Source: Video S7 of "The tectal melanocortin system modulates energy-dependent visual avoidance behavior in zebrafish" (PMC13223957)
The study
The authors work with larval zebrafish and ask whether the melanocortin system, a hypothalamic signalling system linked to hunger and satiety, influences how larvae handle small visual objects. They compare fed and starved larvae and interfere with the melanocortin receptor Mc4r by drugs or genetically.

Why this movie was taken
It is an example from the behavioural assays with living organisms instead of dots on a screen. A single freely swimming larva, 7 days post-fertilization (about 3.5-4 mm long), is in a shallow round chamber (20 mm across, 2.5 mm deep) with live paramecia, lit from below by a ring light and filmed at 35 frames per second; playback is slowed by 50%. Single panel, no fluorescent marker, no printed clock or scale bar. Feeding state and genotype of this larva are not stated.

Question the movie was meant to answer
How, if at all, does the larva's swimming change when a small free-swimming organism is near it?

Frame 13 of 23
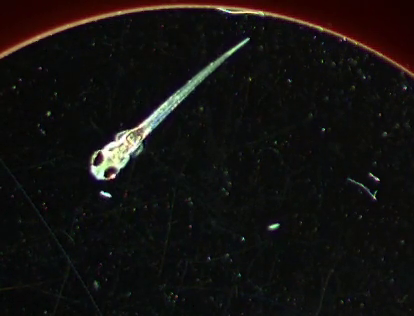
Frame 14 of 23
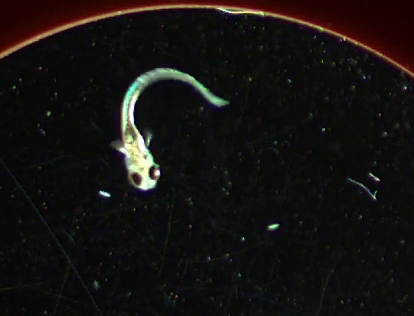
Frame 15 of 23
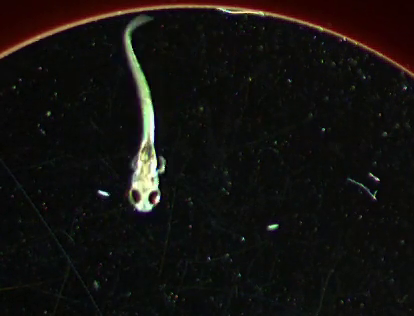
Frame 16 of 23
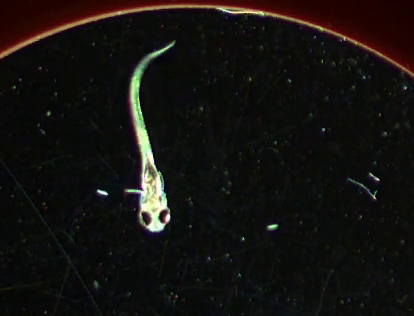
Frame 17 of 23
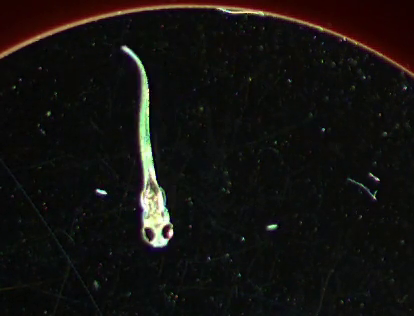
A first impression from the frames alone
The turn matches the ciliate's bearing from the eyes, but is about three times what the body pivot needed to face it. In frames 13-14 the larva rotates almost in place around the swim bladder. Estimated by eye in frame 13, the ciliate is about 20° left of the body axis from that pivot, about 45-50° from between the eyes, and more from the snout tip. A pivot of about 20° would have put it directly ahead at roughly 0.2 mm, within striking reach. The larva instead swings 65-70° and keeps a net turn of about 55-60°, close to the eye-centred bearing. At this range the distance from eyes to pivot is as large as the distance to the target. An orienting command coded in retinal coordinates without distance correction would therefore overshoot and carry the head past the prey. This is a specific alternative to avoidance: a near-field parallax error. The absence of eye convergence argues against it. One event cannot separate it from avoidance or chance.

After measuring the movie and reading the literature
Larva turns past nearby ciliate and swims off
In one filmed bout a zebrafish larva with a ciliate half a millimetre from its eyes swung about three times further than needed to face it and swam off, which looks more like the avoidance the authors filmed than a mis-aimed hunting turn, though a chance turn cannot be excluded.

The untestable parts come first. No movie lacks objects, so I cannot say how often a larva makes such a turn by chance, and no hunting bout here combines this range with a bearing above 20°. What follows concerns one bout of one fish.

The first reader saw a larva turn far past a ciliate almost at its snout and proposed that it aimed with an eye-centred bearing while rotating about a point further back. The geometry is right. In frame 13 the ciliate is 53° left seen from between the eyes, 0.6 mm away, but about 22° left from the body pivot; the computed rotation centre is 36 px behind the eyes, on the midline. The larva swings 71° in one frame and settles at 60°, with heading jitter below 1°. That is 2.8 times what facing required. The match to eye bearing is 7° for the net turn and 18° for the peak.

The explanation is not supported. The eyes stay at 23-42° vergence, against 46-79° in nearly all hunting frames of mmc6. The mmc6 hunt also bears on the parallax idea. Judged by prey position at bout start, it partly favours it: 3 of 4 turns exceed the pivot bearing and lie nearer the eye bearing, and the two closest bouts end 9-12° past the prey. But the prey was drifting the same way. Against its position at bout end, 4 of 4 turns match the pivot bearing within 5°, and 4 of 4 miss the eye bearing by 6-23° (hand arithmetic). Hunting larvae are reported to project prey motion forward, and published hunts show more undershoot than overshoot, mostly at longer range.

The authors' label, avoidance, fits better: the larva leaves the ciliate right-rear and more than three times further off, without correcting. mmc3, by file order their 1° avoidance clip, looks alike: dot about 60° right from the eyes, a right turn of 70-78°, past it and away (low resolution, hand-corrected, the automatic bearing was +86°). mmc9 does not agree on side: in 2 of 2 bouts with a lateral object it turns the other way, once by 77° net. Same-side turning is thus 2 of 4, no better than chance, and the likeness to mmc3 is weak evidence.

The paper captions this event type as avoidance and describes 'slower turning avoidance swims'; Fig 4 plots only rates, and the supplement legends deal with dot-assay speed, distance and response probabilities. What remains as new is only that an avoidance turn can pass through the object's side. Deciding test: turn angle against both bearings over all scored avoidances, with object-free bouts as baseline.

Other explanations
A. Near-field parallax error in a hunting turn (~5%). For: net turn (60°) is near eye bearing (53°). Also, taking prey position at bout START, the mmc6 hunting turns were larger than pivot bearing in 3 of 4 bouts (10.6° v 6.8°, 13.3° v 4.7°, 14.5° v 8.0°) and nearer to eye bearing in 3 of 4 (11.3°, 9.5°, 18.5°); one ratio, 2.8, equals the main clip's; and the two closest bouts ended 9-12° past the prey as seen from the eyes, as parallax predicts. Against: the prey was drifting in the turn direction. With prey position at bout END (hand arithmetic from checks, pivot 36 px), pivot bearings are about -54°, +10°, +11°, +12° for turns of -49°, +10.6°, +13.3°, +14.5°: within 5° in 4 of 4. Eye bearings are about -73°, +17°, +20°, +25°: off by 6-23° in 4 of 4. PMC6930116 reports that hunting larvae do project prey position forward (abstract). And the main clip has no eye convergence. Caveat: 1 fish, 4 bouts.
B. Chance turn unrelated to the ciliate (~22%). For: single event, no baseline, side of turn 2 of 4. Against: close range and immediate departure.
C. Wall or touch response (~3%). Tail near the wall beforehand; not testable.

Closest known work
PMC3650304 (opened): prey-directed swims; turns minimise prey angle to ~8° for initial angles 0-60°, undershoot in 64% and overshoot in 36% of 107 swims; distance from the head/eye midpoint. Same: turn versus target angle with paramecia. Differs: hunting only, mean distance down to ~0.9 mm against 0.6 mm here.
PMC6930116 (opened in passages; abstract): mouth-centred 3D hunting rules, forward projection of prey; fits go awry in the last three bouts of aborted hunts. Differs: no eye-versus-pivot parallax in the passages read.
PMC13223957 (opened): nearest for the event itself, small-object turning avoidance. What is left as new: only the geometry of one avoidance turn, unreplicated as a rule.
PMC7550190, PMC4281881, PMC12237402: search openings only.

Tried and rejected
- Turn opposite to the object's retinal drift: fits mmc3 and mmc9 bouts 1 and 3, fails in the main clip (bearing -44° to about -55°, turn negative).
- Swim opposite to the object's motion in the arena: near-opposite in about 3 of 5 bouts by hand; too few.
- Same-side turning as a rule: 2 of 4 lateral bouts. mmc9 bout 1 (object -31°, turn about +16°) and bout 3 (object +119°, turn -77°) go the other way; mmc9 bout 2 (object about -2°, ahead, turn about -17°) is uninformative.
- Pivot choice as artefact: 30-45 px changes bearing only 20-26°.
- Automatic mmc3 heading from the two darkest peaks: faulty in many frames (two pixels of one eye). It gave +86° eye and +46° pivot bearing in frame 19, less favourable to the likeness with the main clip; I used peaks (362,149),(365,147) plus the tail axis by hand.
- mmc9 lacks a usable fit in frames 20-21, 29-47, 74 and 119 and a bad one in 75; only bout start and end used. Its small moving dots are presumed, not proven, Diophrys.
- Vergence outliers in mmc6 frame 48 and mmc7 frame 4 ignored.
- An object-free turn baseline and near, wide-angle hunting bouts could not be tested.

